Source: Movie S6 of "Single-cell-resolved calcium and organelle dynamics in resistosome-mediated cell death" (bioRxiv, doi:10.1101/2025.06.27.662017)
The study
The authors switch on a plant immune receptor pathway in Nicotiana benthamiana leaves and film single cells by live confocal microscopy. Leaves transiently express the sensor Rpi-blb2, the helper NRC4 and a copper-inducible pathogen effector, AVRblb2. Two days later, copper solution turns on the effector, which activates NRC4 through Rpi-blb2 and leads to hypersensitive cell death.

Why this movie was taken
To follow calcium and NRC4 together in the same cells. Left panel: RCaMP1h, a red calcium reporter (brighter when calcium rises), pseudocoloured from black through purple and orange to yellow-white. Right panel: NRC4-GFP in the same field, showing where NRC4 is, pseudocoloured from dark blue through green and yellow to red. The colours therefore show intensity, not different labels. The printed clock (h:min:s) runs from 00:00:00 to 02:30:53; the delay between copper treatment and time zero is not stated for this movie. Scale bars 20 µm.

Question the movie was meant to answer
How do calcium signal and NRC4 location change in individual cells after induction, and how are the two related in time?

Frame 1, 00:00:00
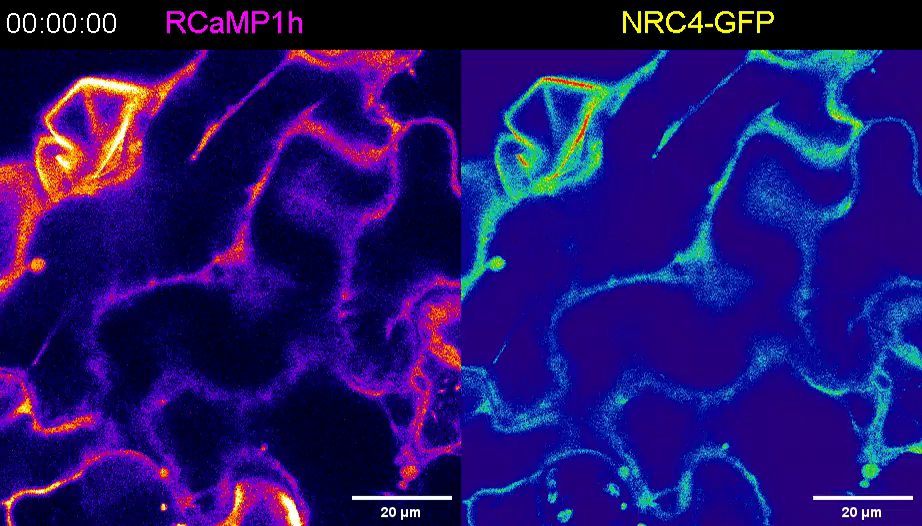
These are leaf epidermal pavement cells, whose lobed outlines interlock like puzzle pieces. A large vacuole fills most of each cell and excludes both probes, leaving the cytoplasm as a thin peripheral layer with occasional strands. From other work, resting NRC4 is a largely cytosolic helper. When Rpi-blb2 detects AVRblb2, NRC4 assembles into a membrane-associated resistosome, thought to let calcium into the cell and drive hypersensitive death. The experiment asks whether NRC4 relocates before, with or after the calcium rise in each cell.

Most cells still look intact, with NRC4-GFP spread smoothly through the same cytoplasmic layer as RCaMP1h and no widespread peripheral puncta. The brightest feature, a folded set of cytoplasmic sheets in the upper-left cell, is strong in both channels, so dense cytoplasm or high expression could explain it without raised calcium. Two signals do not match: a cell at the lower edge is bright for RCaMP1h but modest for NRC4, perhaps from higher calcium or unequal expression, and a neighbour holds a few bodies bright mainly in the GFP channel, possibly NRC4 clusters or plastid autofluorescence. RCaMP1h reports intensity only, so changes within each cell will tell more than differences between cells. Copper was already given, so this is not necessarily an uninduced baseline.

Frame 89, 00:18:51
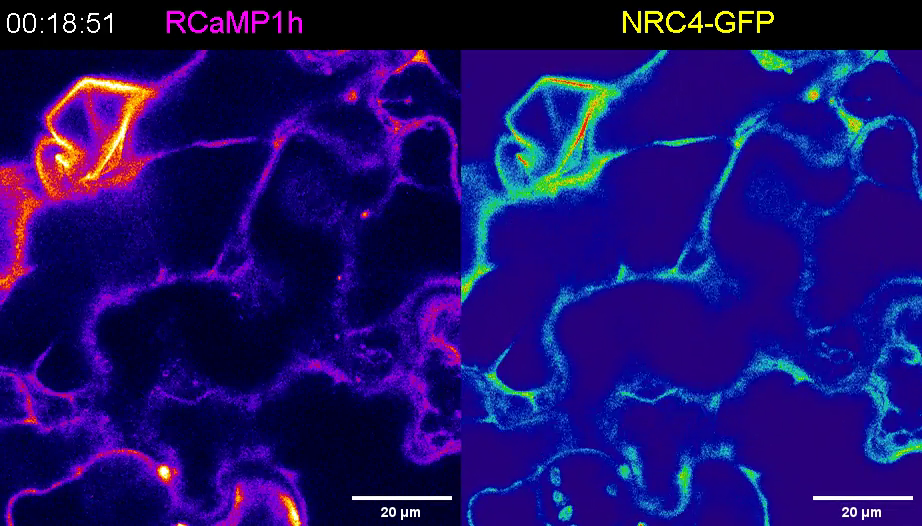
The cells are still alive and streaming, with no lasting calcium surge or NRC4 relocation. Cytoplasmic strands through the vacuoles form, shift and disappear within minutes; one now spans the upper cell to the central cell's border. Such remodelling needs working actomyosin and intact vacuoles, so most brief bright patches mark cytoplasm gathering there, especially as NRC4-GFP brightens with them.

A small cell at the right edge is a possible exception. Its RCaMP1h rises about 1.5-fold at 3–4 min and more weakly at 15 min while its NRC4-GFP stays level, then falls within a minute or two. These are probably small, reversible calcium transients, though local streaming could contribute.

Elsewhere RCaMP1h fades gradually while NRC4-GFP holds fairly steady. Even the rigid folded structure loses about a fifth of its RCaMP1h, so bleaching probably explains much of this. A few tiny stationary RCaMP1h spots lack clear NRC4 counterparts, so they are probably reporter aggregates or autofluorescence rather than resistosomes.

NRC4 remains smooth along most cell edges. The folded structure barely moves while its surroundings stream, so it may be a collapsed or already dead cell.

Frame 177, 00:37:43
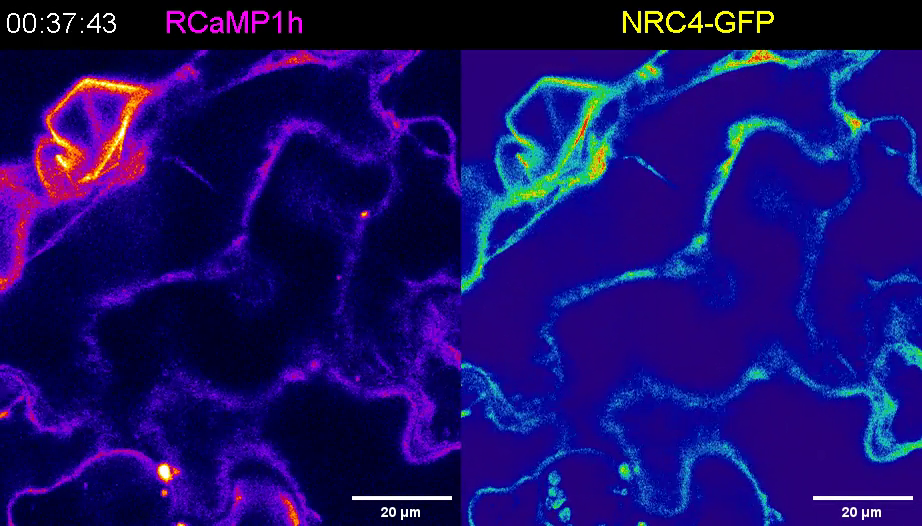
The epidermal cells are still alive, and no cell has yet made a sustained calcium rise. In the upper cell, the strand that crossed the vacuole is gone within a few minutes; others come and go, and by the end a thick cytoplasmic band runs along that cell's far side, so actomyosin still works and the vacuoles are intact. Brief RCaMP1h peaks at cell junctions and beside the central cell usually brighten in NRC4-GFP too, which fits passing cytoplasm better than calcium pulses. The small right-edge cell brightens again at about 28 min without NRC4-GFP gain, probably another brief calcium transient.

The lower cell is slowing down. From about 32 min the cytoplasm along its borders changes only about half as much between frames as before, while the border between the central and right-hand cells keeps changing as fast. Its streaming is therefore probably failing, well before any NRC4 gathering is visible there.

RCaMP1h keeps drifting down along the central cell's borders, while NRC4-GFP holds and becomes patchier on its upper shoulder. Streaming cytoplasm pooling there is as likely as early NRC4 gathering, and discrete, persistent membrane puncta are not evident. The folded structure stays rigid while the cytoplasm beside it reorganises into strands, so at least one adjoining cell is living.

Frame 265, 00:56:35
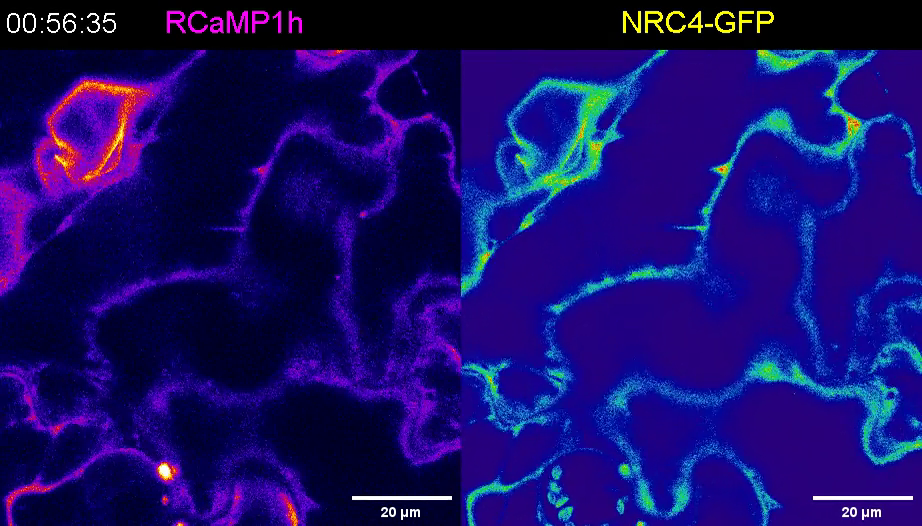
The lower epidermal cell makes two reversible calcium transients without moving its NRC4. RCaMP1h rises along the cell's whole outline, from its lower lobe to the junction under the central cell and its right-hand border, at about 38–41 min, falls, then rises again at about 44–49 min, each time to roughly 1.3–1.7 times the level just before. NRC4-GFP along the same borders scarcely follows, and other cells do not brighten together with it, so passing cytoplasm or focus cannot easily explain the pulses. They are weaker and briefer than a lasting surge would be; whether NRC4 channels or ordinary signalling cause them is unknown. The cytoplasm in this cell has meanwhile become nearly static.

The upper cell keeps streaming. A long strand crosses its vacuole at about 41–44 min and is gone by 47 min, while cytoplasm collects at the junction above the central cell and later thins. The patchy NRC4-GFP on the central cell's upper shoulder smooths out within minutes, so it was probably passing cytoplasm rather than early NRC4 gathering. Small peaks now project from that border into the upper cell in both channels and are probably strand bases. NRC4-GFP also looks slightly beaded along the lower-left border; only persistence would separate clustering from uneven, thin cytoplasm.

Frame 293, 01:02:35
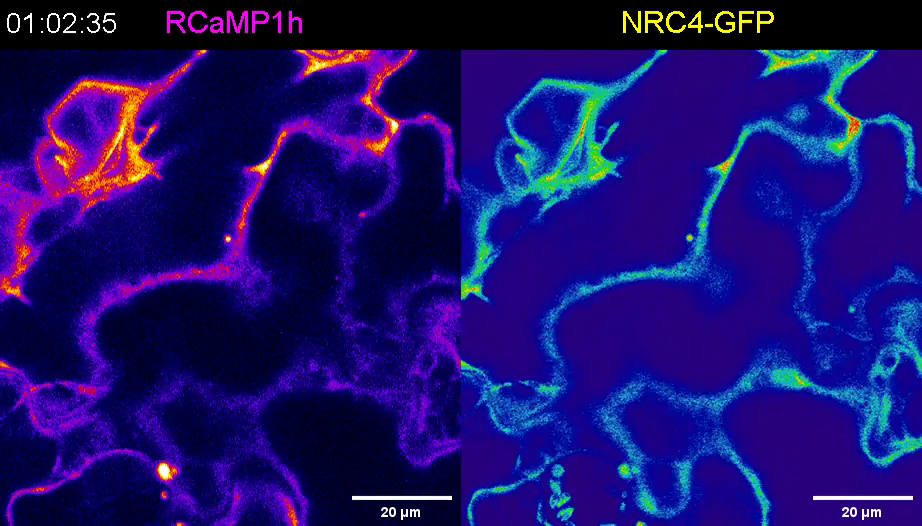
The upper epidermal cell has started a large calcium rise. RCaMP1h is still dim along its edge at 59:35, brighter at the upper-right junction by 01:00:00, and about threefold up there by 01:00:52. It then climbs along the border and reaches the lower-left edge and the cytoplasm beside the folded structure by 01:02:35. This spread, about 0.5 µm/s, suggests a calcium wave through one cell's cytoplasm, perhaps from local channel opening followed by diffusion or calcium-induced release. The central cell's far borders stay dim, so neighbours are not clearly joining in.

NRC4 begins to gather where calcium first rose. Along the wall at the upper right, NRC4-GFP brightens within a minute or so of calcium onset and is about 1.4 times its earlier level by 01:02:35, becoming a narrow line. On the rest of the border it stays flat or falls slightly, so passing cytoplasm or focus cannot easily explain either change. NRC4 is probably concentrating at the plasma membrane as calcium enters, with no puncta yet. From other work, a related resistosome, wheat Sr35, forms a calcium-permeable channel (PMC9581773).

The cell's cytoplasm also stops shifting at about 01:00: frame-to-frame movement of NRC4-GFP falls by a third and strands begin to fragment. Streaming therefore fails as calcium rises, before puncta.

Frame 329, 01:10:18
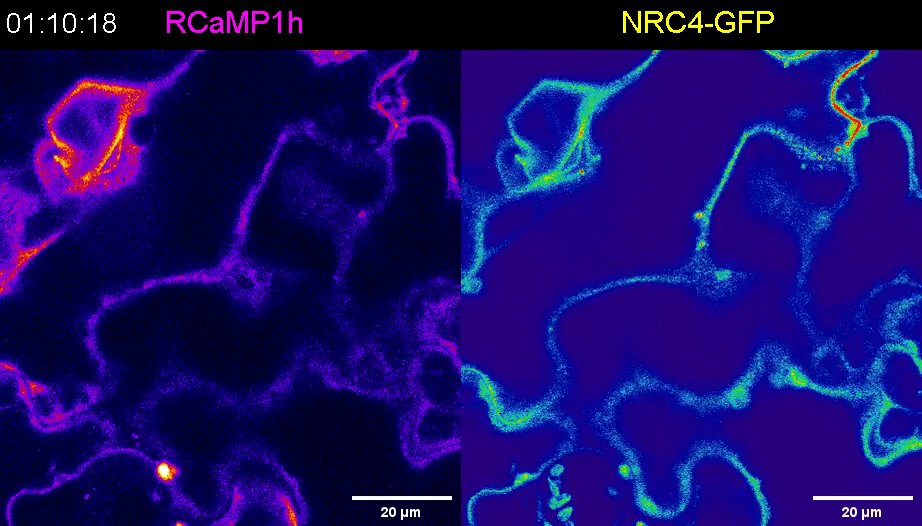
The upper cell's NRC4 first condenses along one membrane, then breaks into puncta as calcium falls. Between 01:03 and 01:05 the NRC4-GFP line along the upper-right wall sharpens and reaches about 1.7 times its level before the calcium rise, near the top of the display range, while RCaMP1h there is past its peak but still raised. It stays intense as RCaMP1h falls. Cytoplasm on the neighbour's side keeps forming loops, so the enriched membrane probably belongs to the upper cell. This early concentration could be where active resistosomes assemble.

Fixed puncta follow. One stands at the lower end of the bright line by about 01:07:43, more appear on the shoulder by 01:08:35, and by 01:10:18 they dot the shoulder down to the central junction, with no matching RCaMP1h spots. RCaMP1h meanwhile dims along the border over almost eight minutes, much more slowly than it rose. That fits calcium removal or reduced entry, although reporter loss or acidification could also contribute.

The vacuolar strands fail over the same period. Some break into drifting beads by about 01:03 and most are gone by 01:07, but a thin strand and a loop beside the folded structure last to about 01:10. Calcium-driven actin disruption is a plausible cause. The vacuole still excludes both probes, so its membrane has not clearly ruptured.

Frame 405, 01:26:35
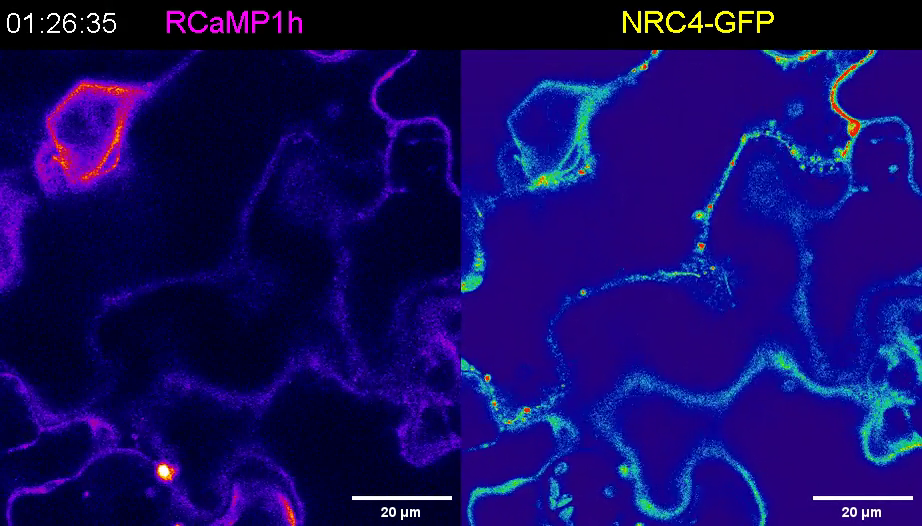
The upper cell's NRC4 is gathering into stable clusters around its edge while its calcium signal fades. Puncta on the shoulder strengthen first. By about 01:15 others stand out at the far lower-left edge, and by 01:26:35 they dot most of the border, including the stretch beside the folded structure. Many hold position for minutes as the smooth NRC4-GFP between them thins, so existing protein is probably being recruited to fixed membrane sites. The continuous NRC4 line on the upper-right wall persists. The puncta lack RCaMP1h counterparts, which argues against cytoplasmic clumps. They could be resistosome clusters, though aggregates are not excluded.

RCaMP1h sinks to a dim level, so the visible clusters grow without a second calcium surge. Reporter loss or acidification could still hide sustained calcium.

The central cell's far borders keep smooth NRC4-GFP, and strands in the right-hand cell keep rearranging, so visible clustering remains confined to the upper cell, even though the lower cell has also become still after its calcium transients. The upper cell's vacuole still excludes both probes. Fine NRC4-GFP filaments near the central junction are of uncertain identity, perhaps membrane or cytoskeletal.

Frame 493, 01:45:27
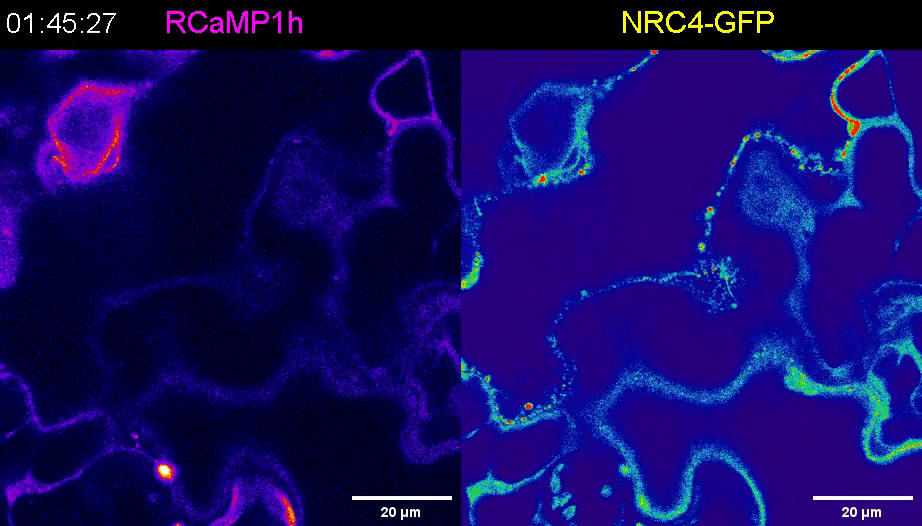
The upper cell is still converting its smooth NRC4 pool into fixed clusters, without a second calcium surge. Several bright puncta on the shoulder and far lower-left edge hold position for nearly 19 minutes. The NRC4-GFP between them thins until the shoulder's steep side becomes a row of separate dots, and finer dots increasingly break up the lower-left border. This favours lasting membrane anchorage over drifting cytoplasm, though aggregates remain possible.

Near the central junction, the NRC4-GFP filaments become a denser patch of dots and short threads, perhaps clusters seen face-on where the section grazes the cell surface.

RCaMP1h along this border fades further. The rigid folded structure also fades, so bleaching probably contributes, and the dimness alone cannot prove that calcium has returned to rest.

A second site of NRC4 gathering appears. From about 01:39, small fixed NRC4-GFP specks stand out along the border between the lower cell and the central and right-hand cells. The lower cell, nearly still since its calcium transients, is the likelier owner, because the right-hand cell still forms and rearranges strands and cytoplasm still gathers in the central cell's shoulder lobe. No RCaMP1h rise accompanies the specks. The upper cell's vacuole still excludes both probes, so overt collapse has not occurred.

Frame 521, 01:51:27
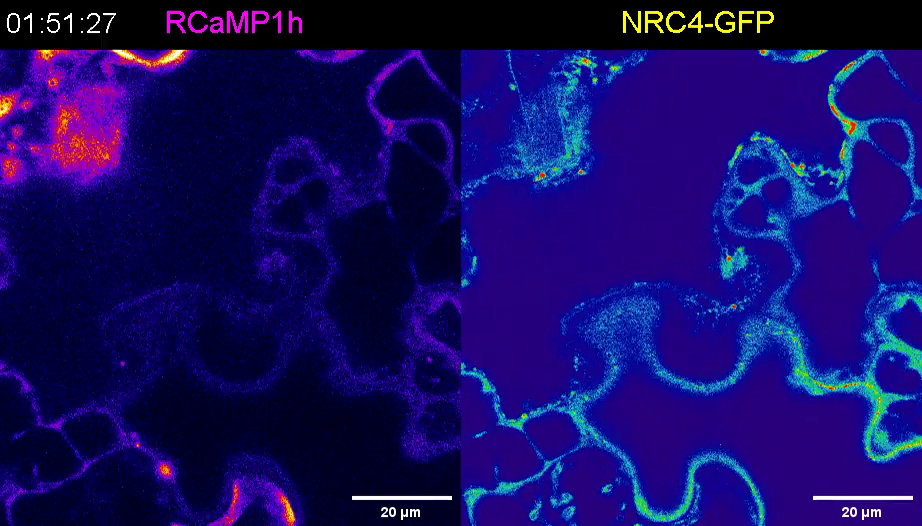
The tissue has probably moved relative to the optical section, so much of this interval's change is a new view of the same cells. Borders shift and change shape across several neighbouring cells at once, and broad patches of cytoplasm appear in the central cell's lobes, as when the section grazes a cell's surface layer. Turgor loss in dying cells could cause such movement, but stage or focus drift is equally possible. A faint RCaMP1h haze begins to appear in the upper cell's vacuole during the shift; out-of-focus cytoplasm or early leakage could produce it.

NRC4 puncta drop out along that cell's lower-left edge and the shoulder's steep side, probably by leaving the section rather than dissolving, since others persist on the shoulder's top and near the central junction. Along the lower cell's border with the right-hand cell, the NRC4-GFP specks join into a thin beaded line. The new plane may favour it, but the specks were already there, so NRC4 is probably concentrating at this boundary too.

From about 01:48, RCaMP1h-bright bodies appear around the folded structure, then a bright arc above it, with weaker NRC4-GFP. A new calcium rise there is possible, but newly exposed dense or dead material could look the same. The structure itself fills in, probably because its sheets are now cut face-on.

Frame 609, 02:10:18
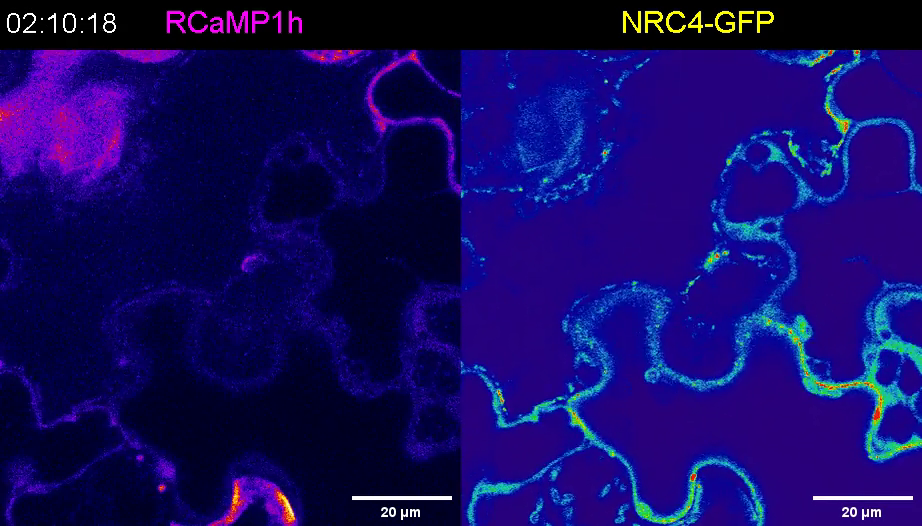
Two events unfold in neighbours of the upper cell. First, the upper-right cell makes a calcium rise. At about 01:55:18 RCaMP1h jumps along that cell's entire visible border within one 26-second step, roughly doubling, and declines to near its earlier level by about 02:00. NRC4-GFP on the same border does not change and nearby structures keep their focus, so this is a real calcium transient rather than moving cytoplasm. No NRC4 puncta follow in that cell by 02:10. The strands that vanish nearby lie in the cell below it.

Second, cell contents in the corner behind the folded structure mix abruptly. Dark, vacuole-like spaces between RCaMP1h-bright bodies fill with an even haze between about 01:59:08 and 02:00:00, and the bright arc above collapses by 02:00:25. The upper cell beside it does not fill. Rupture of the vacuolar membrane in a dying cell best explains such sudden mixing. The earlier bright bodies may then have been that cell's calcium rise, but the section shift hides when it began. NRC4-GFP does not spread with the haze: dots outline the region, suggesting membrane-held NRC4, perhaps with soluble GFP quenched by acidic sap.

NRC4 dots reappear along the upper cell's lower-left edge, supporting their earlier loss from view. The main cluster near the central junction now has a crescent-shaped RCaMP1h counterpart, so it may include trapped cytoplasm.

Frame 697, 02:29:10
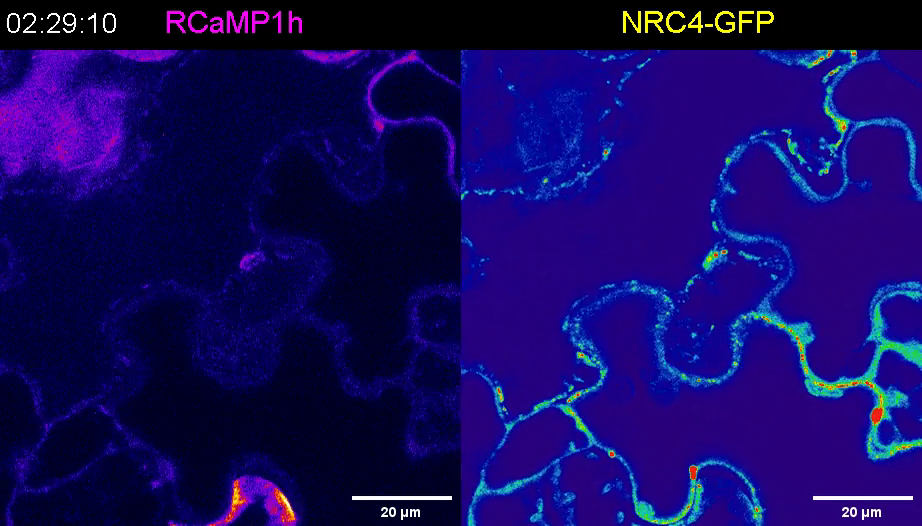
The upper cell remains in its late, clustered state, while its central and right-hand neighbours still stream. NRC4 puncta persist along the upper cell's border and grow crisper on the left shoulder and lower-left edge. No second RCaMP1h surge accompanies this. In the central cell, cytoplasmic loops come and go in the upper lobe, and in the right-hand cell strands cross the vacuole at about 02:16–02:18, so actomyosin still works in both.

The lower cell's boundary with the right-hand cell keeps its thin, beaded NRC4-GFP line without an RCaMP1h rise. A compact body on the adjoining border, and another at the lower edge, become intensely bright in NRC4-GFP alone, perhaps aggregates or plastids.

The RCaMP1h haze inside the upper cell does not grow over these minutes. That argues against continuing leakage into the vacuole; out-of-focus cytoplasm after the section shift, or a limited earlier leak, remains possible.

The upper-right cell has passed its calcium transient by more than half an hour, and NRC4-GFP on its arched border is still smooth; the beads on its other wall were there earlier and lie on the upper cell's side. A calcium rise is thus not always followed by visible clustering. The diffuse material beside the folded structure persists, fitting a dead cell.

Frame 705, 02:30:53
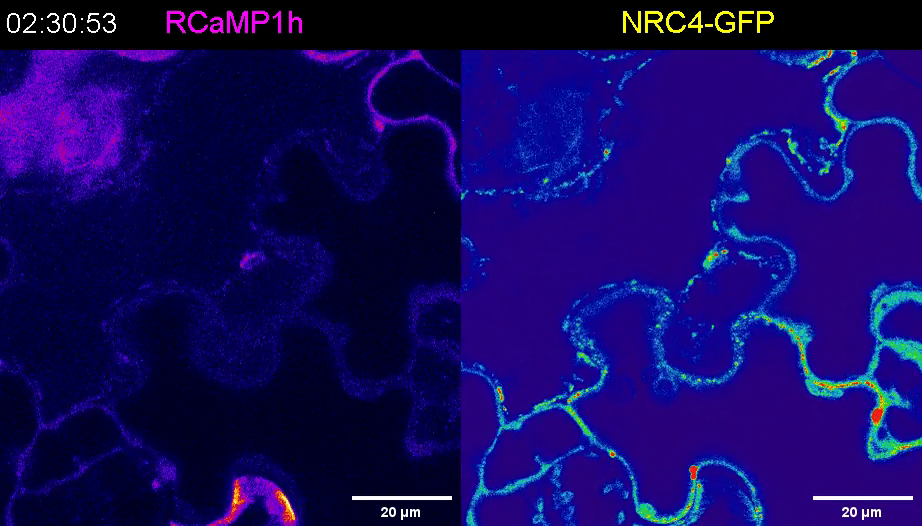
The tissue barely changes in these last two minutes, and the upper cell ends the recording in its late, clustered state. Its NRC4 puncta hold their places on the shoulder, near the central junction and along the lower-left edge, and RCaMP1h shows no new surge. The faint RCaMP1h haze inside this cell is steady, so full collapse is not shown. The central cell still moves cytoplasm: a short projection thickens at its upper-left border in NRC4-GFP, probably a strand base.

Across the movie, the upper cell gives the clearest sequence. Calcium rose from about 01:00 and streaming stopped with it; NRC4 gathered into a continuous line along one wall over the next five minutes; fixed puncta followed from about 01:08, as calcium signal fell. Membrane concentration of NRC4 therefore began with the calcium rise, to within a minute or two, and the visible puncta came about eight to ten minutes after it. Active resistosomes are probably small and early, and the puncta late products, but channel activity was not measured here.

Other cells vary. The lower cell had two brief calcium transients and much later a beaded NRC4 border, the upper-right cell had calcium without new clustering, and a corner cell ruptured. One full sequence cannot establish a general order.

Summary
In this system, AVRblb2 perceived by Rpi-blb2 activates NRC4, thought to form membrane resistosomes that admit calcium and kill the cell; a related resistosome, wheat Sr35, is a calcium-permeable channel (PMC9581773). For the first half hour the epidermal cells streamed and NRC4-GFP stayed smooth, while RCaMP1h drifted down, probably largely by bleaching. The lower cell slowed from about 32 min and made two brief calcium transients (about 38–41 and 44–49 min) with no NRC4 change. At about 01:00 RCaMP1h rose in the upper cell, spreading from the upper-right junction to the lower-left edge by 01:02:35, and streaming stopped. NRC4-GFP gathered into a bright line on the upper-right wall by 01:05, fixed puncta appeared from about 01:08, and the last strands were gone by about 01:11. By 01:26:35 puncta dotted most of the border. From about 01:46 the tissue shifted relative to the section. A beaded NRC4 line formed along the lower cell's border, the upper-right cell had a calcium transient at 01:55:18, and a corner cell's contents mixed abruptly at about 01:59–02:00. The upper cell kept its puncta, and its collapse was not shown.

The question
The movie answers this fairly well for one cell. In the upper cell, NRC4 changes in two steps. First, NRC4-GFP concentrates along the wall where calcium first rose, starting within a minute or two of calcium onset (01:00) and reaching about 1.7 times its earlier level by 01:05, while RCaMP1h is still raised. Second, fixed puncta appear from about 01:08 and spread as RCaMP1h falls, without a second surge. Membrane enrichment thus accompanies the calcium rise and puncta follow it by about eight to ten minutes. This fits small active resistosomes letting calcium in before they coalesce, but the order does not prove cause, and bleaching or acidification could dim RCaMP1h. Other cells differ: the lower cell's transients came some 50 minutes before NRC4 specks on its border, and the upper-right cell's transient brought no new clustering in 35 minutes.

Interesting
1. The upper cell's cytoplasm froze as calcium rose, and its strands fragmented over the next ten minutes, partly overlapping puncta formation. Calcium may dismantle actin. I am confident that streaming stopped before puncta, less so of the cause. Imaging Lifeact with calcium, with and without channel blockers or a channel-dead NRC4, would test it.

2. The calcium rise began and NRC4 first concentrated at the same wall, and calcium then spread at about 0.5 µm/s. That wall may be where active channels first assemble. The coincidence is clear, the cause is a guess. Membrane-marker imaging and local calcium uncaging, with a membrane-targeting NRC4 mutant, would help.

3. Calcium signals took different forms: repeated brief pulses in the lower cell, a single transient in the upper-right cell about four minutes before the corner cell ruptured, and a stronger rise with clustering in the upper cell. Some may be responses to dying neighbours rather than to NRC4. The events are clear, their causes are not. An effector-dose reporter, killing single cells by laser, and leaves lacking effector would separate these.

